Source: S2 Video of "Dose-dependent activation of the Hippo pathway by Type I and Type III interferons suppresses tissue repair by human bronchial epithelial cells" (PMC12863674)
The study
The authors grow primary human bronchial epithelial cells (HBEC) from healthy adult donors into confluent monolayers, make a standardized linear scratch, and film the wounded layer with and without interferons, the antiviral signalling proteins that airway cells release during infection. They measure remaining wound area and track individual cells.

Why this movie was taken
It is the interferon-treated half of a pair; S1 Video shows cells without interferon. HBEC on a collagen-coated 10 mm glass dish were pretreated with the Type III interferon IFNλ1 (50 ng/mL; about 16 h before scratching in the general protocol), then given a 300 µm scratch. Single panel, transmitted-light DIC in greyscale on a VivaView incubator microscope (37 °C, 5% CO2); no fluorescent marker is described. One image every 15 min for 48 h; the clock is at upper right. Scale bar 100 µm; the caption gives 0.549 µm per pixel, but this copy may be resized, so use the bar.

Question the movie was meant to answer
How do the cells beside a scratch behave over 48 h in the presence of IFNλ1, and what happens to the open area?

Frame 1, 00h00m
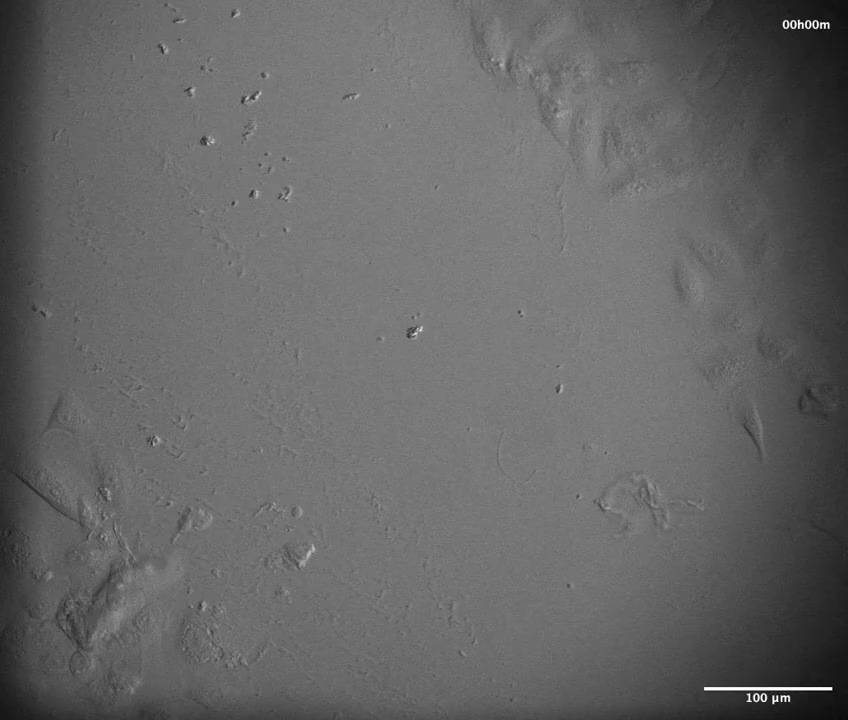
Human bronchial basal-type epithelial cells grow on collagen as a sheet, tied to each other by cadherin junctions and to the matrix by integrins. When a scratch removes neighbours, the cells at the new edge normally lose contact restraint, polarise toward the free space, push out Rac- and actin-driven lamellipodia and crawl in, pulling follower cells along; spreading and later division help fill the gap. IFNλ1 binds IFNLR1/IL10RB on epithelial cells and, through JAK–STAT signalling, switches on interferon-stimulated genes. With about 16 h of pretreatment, that programme was probably running before the wound was made, so the film tests whether cells in this antiviral state can still mount the migratory response. DIC shows shape and movement, not the signalling itself.

Now the layer is freshly wounded and repair has not visibly begun. Two ragged margins face each other across roughly 400 µm of almost bare substrate. The edge cells show no broad lamellipodia; a few are spindle-shaped or partly detached, and the lower-left margin carries a thick, folded flap, probably epithelium peeled back by the tip. Granular remnants and a few isolated, damaged-looking cells remain in the gap, with faint streaks that may be leftover matrix or membrane.

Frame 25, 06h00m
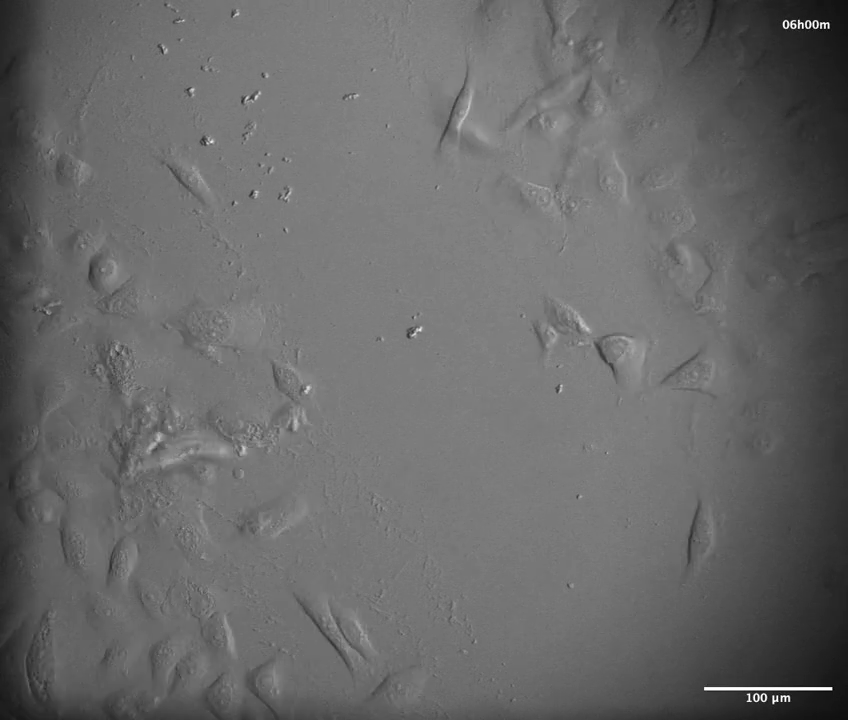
Repair has begun: IFNλ1-treated cells can polarise and crawl, and they have entered the wound from both margins while the granular remnants stuck to the substrate stayed put. In the first two hours, cells at the lower-left margin spread out around the folded flap, but the opposite edge gained little. From about 3 h, elongated cells moved out ahead of both sides, and by 6 h the gap is roughly half as wide at its narrowest.

The advance is loose. Spindle-shaped and triangular cells sit separately or in short chains, with bare substrate between them and the sheet, and the front-most positions change hourly. Their cadherin contacts are probably weak or short-lived. Scattered leaders are not peculiar to IFNλ1, because untreated cells in the companion film also go in singly at 6 h; there, though, the open area has already fallen by well over half, against about a quarter here. Migration and spreading probably supply most of the new cover; no division is clear. The flap turned and travelled about 125 µm, mostly along the margin and partly toward the gap, so moving cells are probably dragging it.

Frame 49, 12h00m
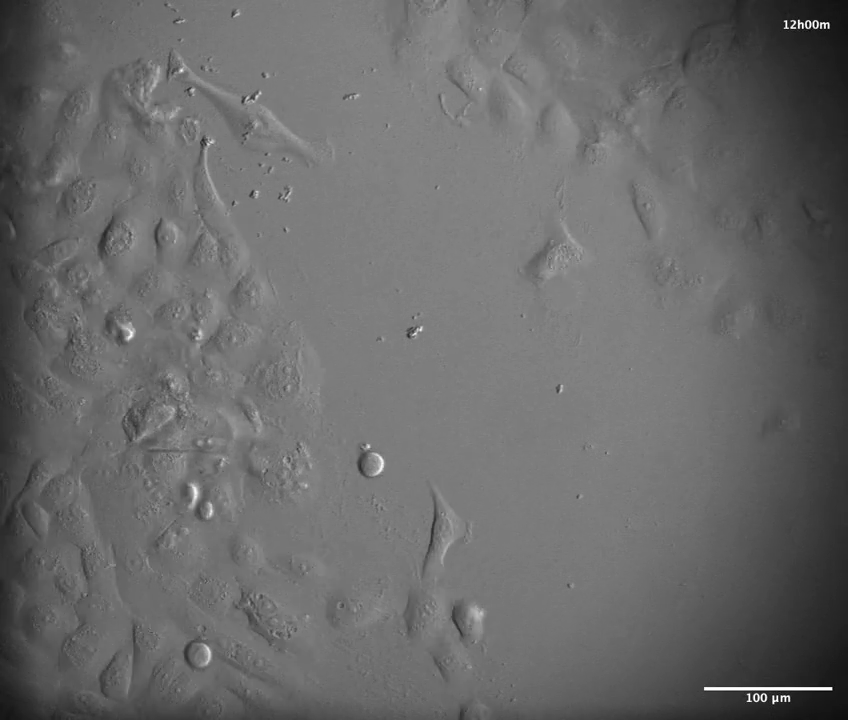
Repair has become lopsided. The left margin has consolidated into a more continuous sheet: flattened cells fill spaces between the earlier leaders and spread around the flap, which has flattened and barely moved. At mid-height this is mostly infilling, but nearer the bottom cells push well into the wound.

The opposite margin did not hold its gains. Its forward cells repeatedly turned back or moved along the wound, leaving its lower half nearly bare and one main outlier ahead, so the gap has reopened at mid-height. These cells can still crawl; probably their direction is poorly sustained and too few followers anchor them. Dim illumination there could hide flat cells. The untreated companion wound, of similar starting width, is already almost covered by 12h, so the delay goes with IFNλ1 in this pair of fields.

Division is already adding cells: one cell in the left sheet rounded at 7h30 and was two by 8h, another split by 11h30-11h45, and a cell in the upper gap rounded by 10h15 and split between 10h45 and 11h. Single round cells at 12h could be mitotic or detaching. A refractile cell carrying round bodies wandered from 8h to 11h; blebbing or an attached dying neighbour is possible.

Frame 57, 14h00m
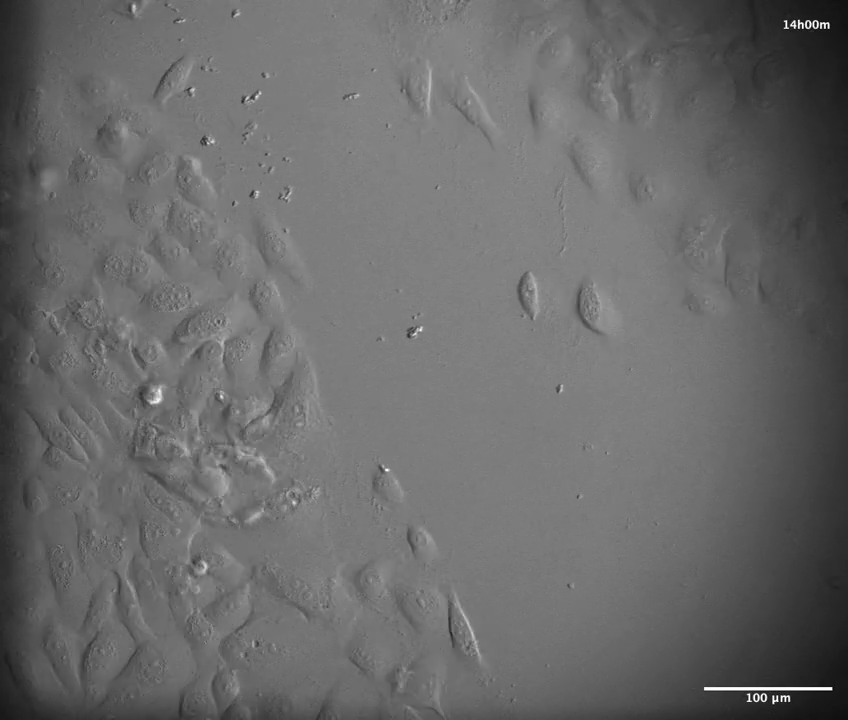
Proliferation keeps adding cells, so IFNλ1 has not stopped these cells from completing mitosis. The two smooth round cells left ambiguous at 12h were both mitotic. The one in the gap had split by 12h15, and the one inside the lower sheet by 12h30. The gap pair flattened by about 13h and then drifted apart, as if their shared contact did not hold. The lone outlier of the far margin became two spindle cells between 13h15 and 13h30, by division or by separation of overlapping cells.

These extra cells have not yet bought much ground. The left margin hardly advanced, but its cells fit together more closely behind it, so new cells and crawling are mostly filling the sheet. Upper edge cells moved along the wound or retracted, and the far margin's lower half stays bare. Proliferation therefore seems not to be the main limit; sustained, coordinated direction probably is. Refractile bodies riding on the left sheet are probably dying or poorly attached cells.

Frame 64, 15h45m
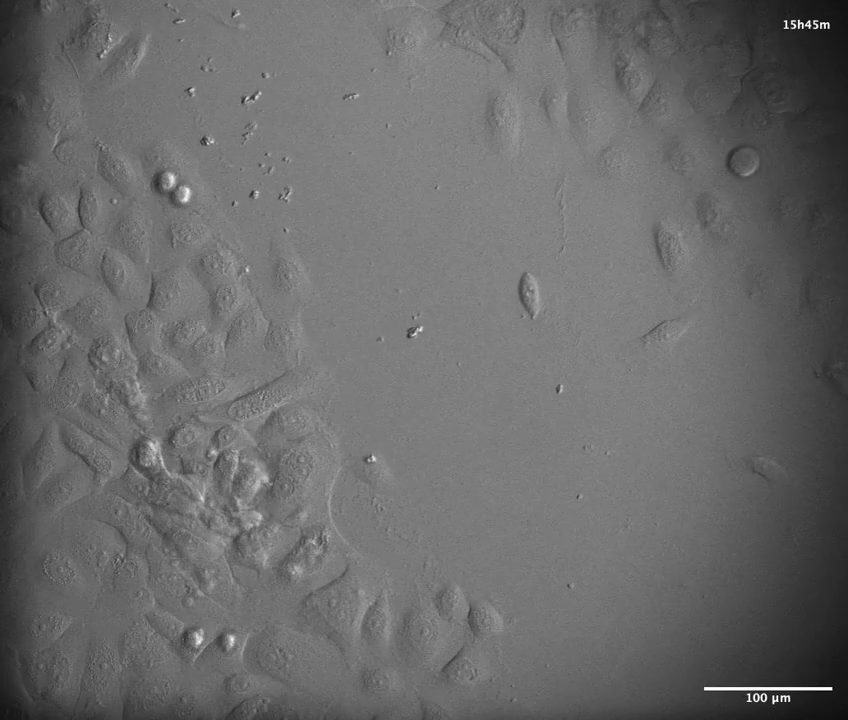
Cells of the left margin are moving together without gaining much ground. Two granular cells that lay above the flap have travelled down and toward the gap, the flap and its attached debris have shifted the same way, and the edge beside it has spread into a smooth, concave lamella. Clearer, packed borders suggest that contacts there are holding, so neighbours probably share the pull.

Beyond the sheet, persistence remains poor. Two cells near the upper left margin ventured out and then rejoined or retreated. Of the two far-side outliers, one barely moved and the other crawled back to its margin. Another cell has slipped into the far side's bare lower half, mostly travelling along the wound.

A far-margin cell has been round since about 15h15, probably in mitosis but undivided. The bright upper-left pair came from one division: a cell rounded by 14h30, was pinched at 15h00 and had become two bodies by 15h30, both still rounded. The lower pair came together from separate bodies, so it is not a division.

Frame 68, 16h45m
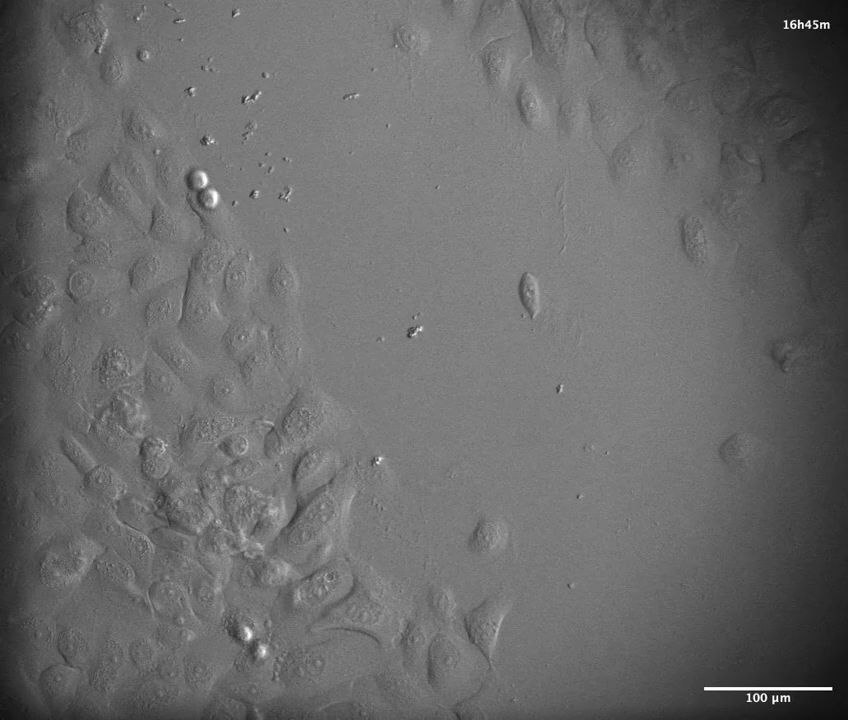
IFNλ1-treated cells are moving quickly but mostly not across the wound, so the open area has hardly changed. One far-side cell crawled about 110 µm in the hour along a nearly straight path, down the wound and back toward its own side. Another left the tip of the lower-left sheet as a spindle, ran some 60 µm along the gap by 16h30, then stalled and spread. Its neighbour moved into the vacated place, while the sheet did not follow. Motility is therefore intact; orientation across the gap and coupling to followers probably limit closure.

The left sheet beside the flap gained only a little, as cells changed neighbours behind the edge and the flap flattened, probably by spreading.

The round far-margin cell was mitotic: it had split by 16h00, and its daughters soon flattened. The bright upper-left daughters have instead stayed round and refractile for over an hour after separating, while shifting with the sheet, so they are probably attaching poorly or dying.

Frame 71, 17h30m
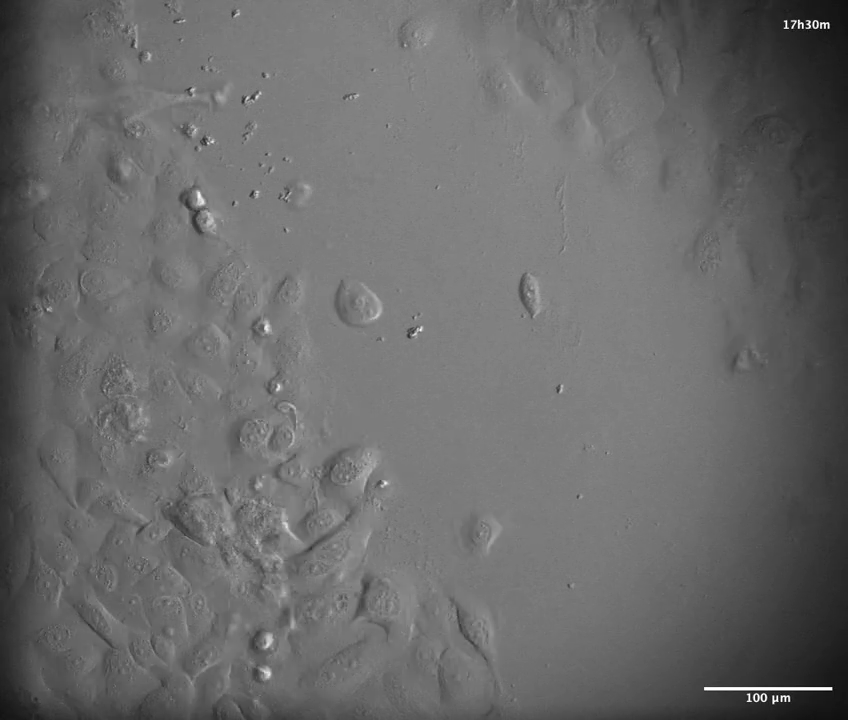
Detachment now stands out from repair: loose material is probably drifting through the medium, while attached cells add little cover. A broad oval cell with a smooth rim first appears in the upper gap at 17h15, alongside a wrinkled sheet-like fragment and a rod-shaped piece. By 17h30 the fragment is gone and an apparently identical oval cell lies about 170 µm further down the wound. If it is the same cell, that speed is far beyond this layer's crawling, so drift is likelier than migration. Where it came from, and whether it is alive, are unclear.

Attached cells still lack a shared direction. One left-edge cell crawled about 35 µm into the wound, up to a bright particle that itself shifted only about 20 µm, without the whole edge following. One far-side cell entered by about 25 µm, while another kept retreating toward the dim margin. The central spindle stayed put. One of the bright upper-left daughters now looks more granular and still has not flattened, which fits poor attachment or dying.

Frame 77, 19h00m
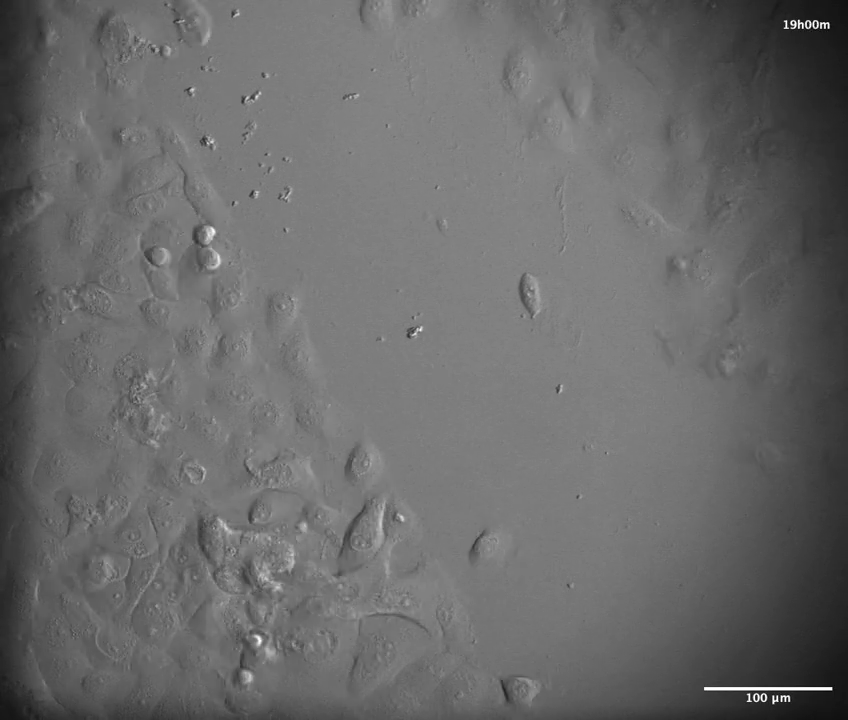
The clearest event suggests that contacts fail to hold at the front. The lone cell ahead of the lower-left sheet crawled back about 60 µm and met the edge around 18h00-18h15, became a spindle, then went out again to near its starting point by 19h00. Reversing after touching a neighbour resembles contact inhibition of locomotion, though poor persistence alone could do it. Another leader left the sheet's lower tip after about 18h15 and moved mostly along the wound, without followers.

The sheet itself held together better: cells spread into the bay below the flap's level, smoothing the margin into a diagonal. The far margin made only small gains, and its lower half stayed almost bare.

Proliferation continues. A cell in the upper left sheet rounded by 18h00 and split between 18h15 and 18h30. It is separate from the older refractile daughters nearby, one of which lengthened around 18h30 and rounded up again, so it is probably alive but poorly attached. The broad oval cell had gone by 17h45, strengthening the case that it was drifting.

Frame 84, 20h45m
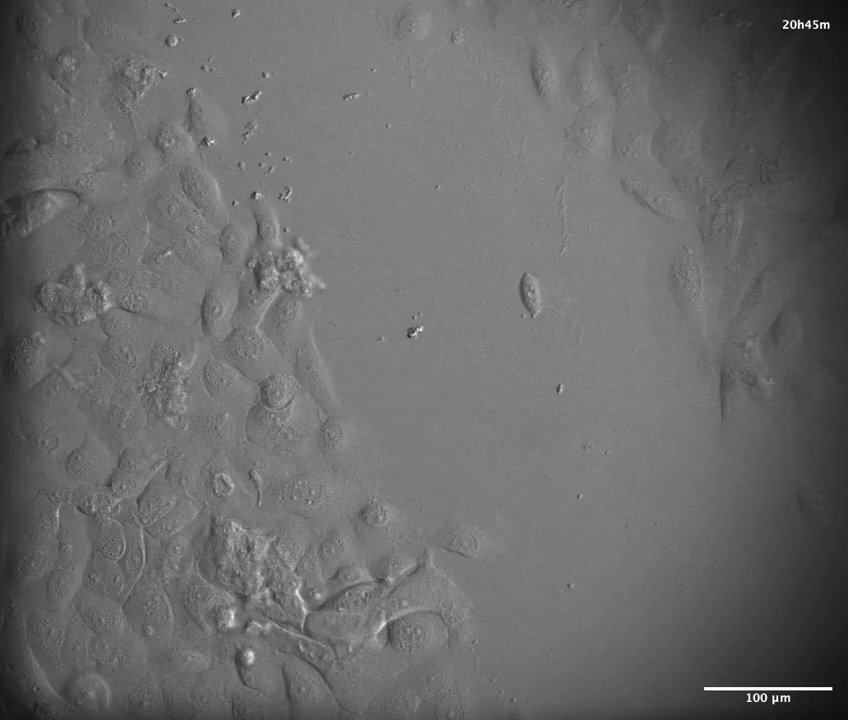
The left sheet is repairing mainly by tightening and reorganising. The lone cell ahead of its lower part went out about 20 µm, turned back by 20h00, and has stayed at the sheet's edge since about 20h15. Its contact now seems to hold, unlike the touch near 18h, though half an hour is too short to call it stable. The other lower leader left the field without visible followers. Edge cells at mid-height elongated along the margin, gaining perhaps 20 µm; a spindle cell beside the flap slid about 60 µm down the sheet.

The far-side cells lie mostly parallel to the wound, and the uppermost retreated about 20 µm, so local gains and losses nearly cancel. The central spindle is still stationary.

Loose debris is collecting on the epithelium. One granular clump appeared briefly at 20h00, and by 20h30 a similar one covered the refractile pair, so capture of drifting material is likelier than the pair breaking up. A cell rounding in the left sheet could be entering mitosis or overlapping its neighbour.

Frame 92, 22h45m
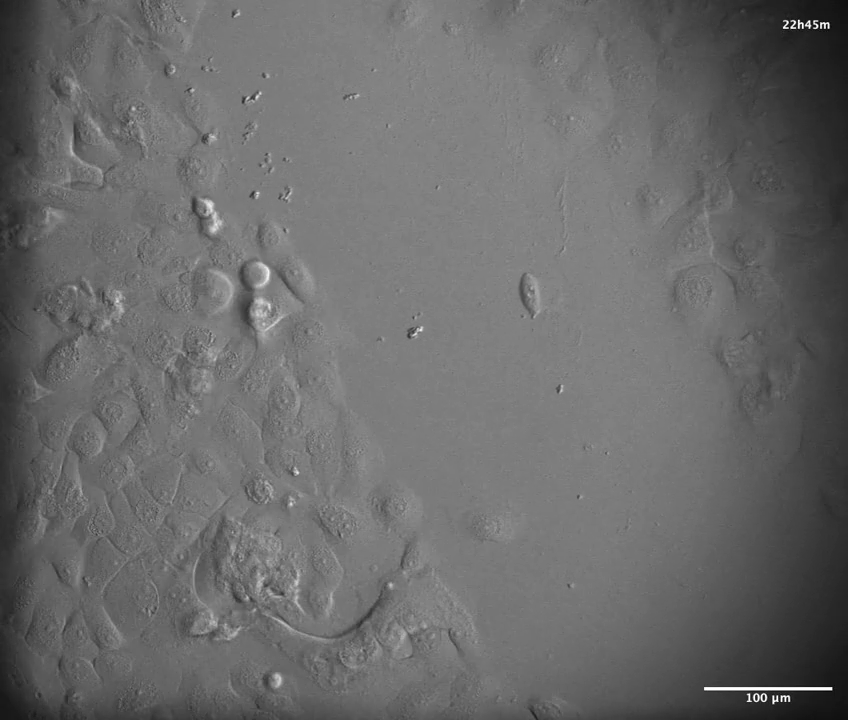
Proliferation continues at the wound edge, while crawling still adds little cover. A cell at the upper left margin was smooth and round at 22h00 and had become a touching pair by 22h30, so it divided; by 22h45 the pair looked uneven, perhaps from early spreading. A nearby smooth round cell is probably in mitosis, but has not split. A far-margin cell rounded by 21h30 and may have divided by 21h45, though the area is dim.

The left sheet's mid-height edge spread by roughly 20-30 µm into a broad, thin lamella, straightening the margin with its cells close together. The lone cell ahead moved out again by about 20 µm, leaving bare substrate behind it, so its 20h15 contact did not last. Far-side cells flattened or pulled in processes without net advance.

The granular clump left between 21h45 and 22h00, exposing a refractile body; this fits loosely captured debris. The possible mitosis at 20h45 flattened without a visible split, so overlap is likelier.

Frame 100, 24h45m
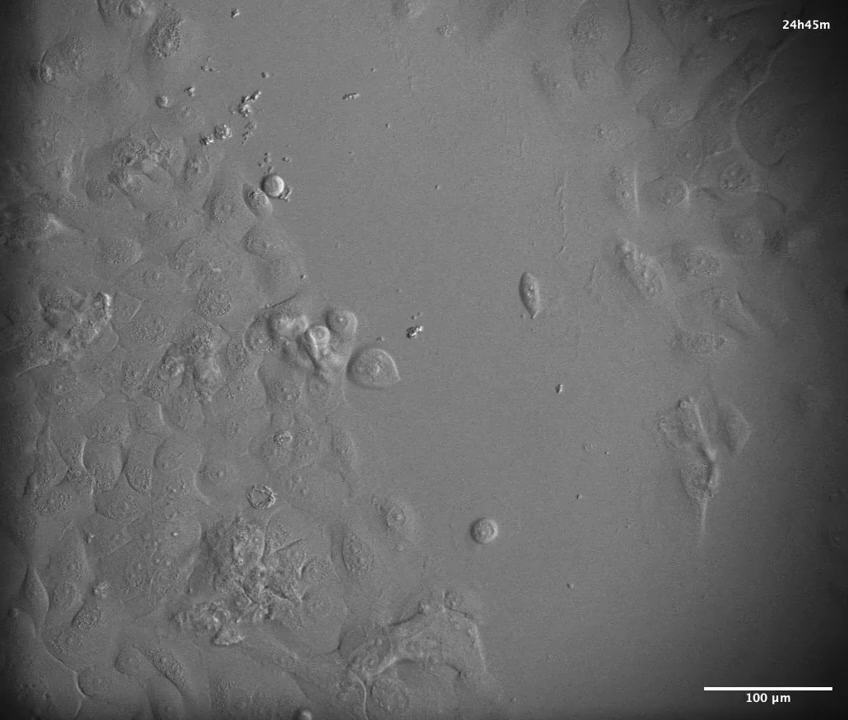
The far margin is now making the clearest gain. A cluster there crawled roughly 75 µm diagonally into its bare lower half, mainly after 23h30, and by 24h45 a long, thin process points down the wound. Cells higher on that side also entered the gap by roughly 40 µm. The cluster travels together, so these IFNλ1-treated cells can keep some contacts while moving, although bare substrate still separates it from its margin.

The left sheet mostly reorganised around the flap, with little net advance. The lone cell ahead of it rounded by 23h30 and has stayed undivided for over an hour: slow mitosis or weakened adhesion could explain this.

The smooth round cell at 22h45 became two refractile bodies by 23h00, probably by division. They stayed rounded for at least half an hour, then mingled with a granular clump. The upper pair also remained rounded until at least 24h30, so my suggestion of early spreading was premature. A broad oval cell jumped about 145 µm between 23h30 and 23h45, then lingered beside the sheet, probably drifting before lodging there.

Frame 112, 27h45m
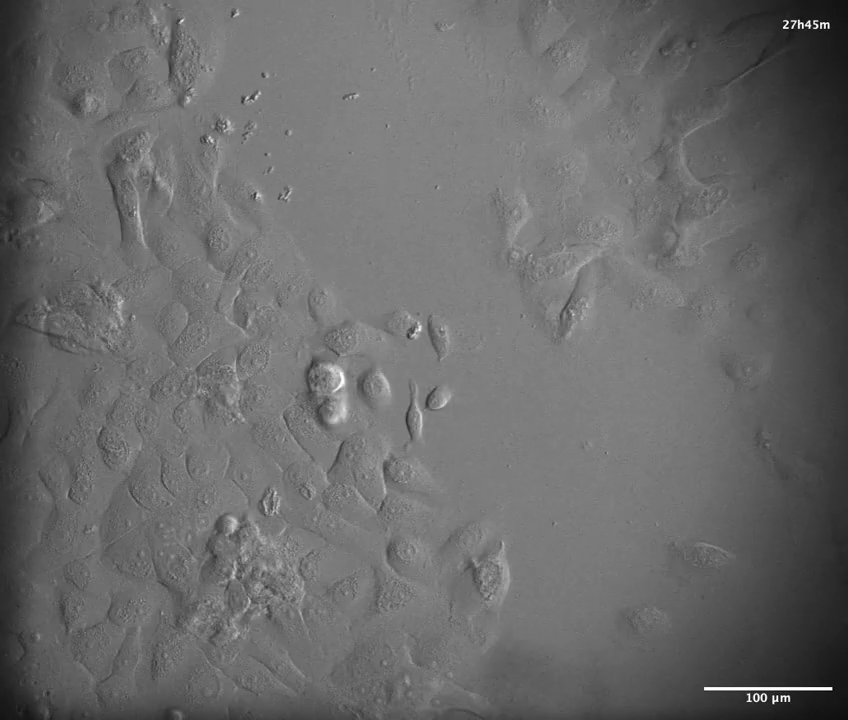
Both sides now advance together, giving the largest gain for hours. Far-side cells crawled inward by roughly 80-100 µm and by 26h45 had caught up with the long-stationary central spindle, which had itself begun to edge away from them into the gap. It then seems to have left them, crossing about 50 µm to the left-side outliers by 27h30. On the left, cells packed behind an edge that gained roughly 50 µm around mid-height, narrowing the gap between outliers there to about 100 µm. The upper gap remains wide.

The far cluster's contacts did not last. Its elongated front cell covered about 180 µm from its 24h45 position to the left front by 26h45, parting from its companions at about 26h00, then shortened beside the lone cell there, perhaps slowed by contact. One companion turned up to the far-side front; others stayed scattered in the bare half. Fast crossing without followers adds little cover.

The lone cell flattened by 26h00 without dividing, favouring temporarily weakened adhesion over mitosis. A spindle cell ahead of the left sheet rounded by 26h30, split by 27h15, and its daughters were already apart and respreading by 27h45. The broad oval cell jumped again and vanished by 26h15, supporting drift.

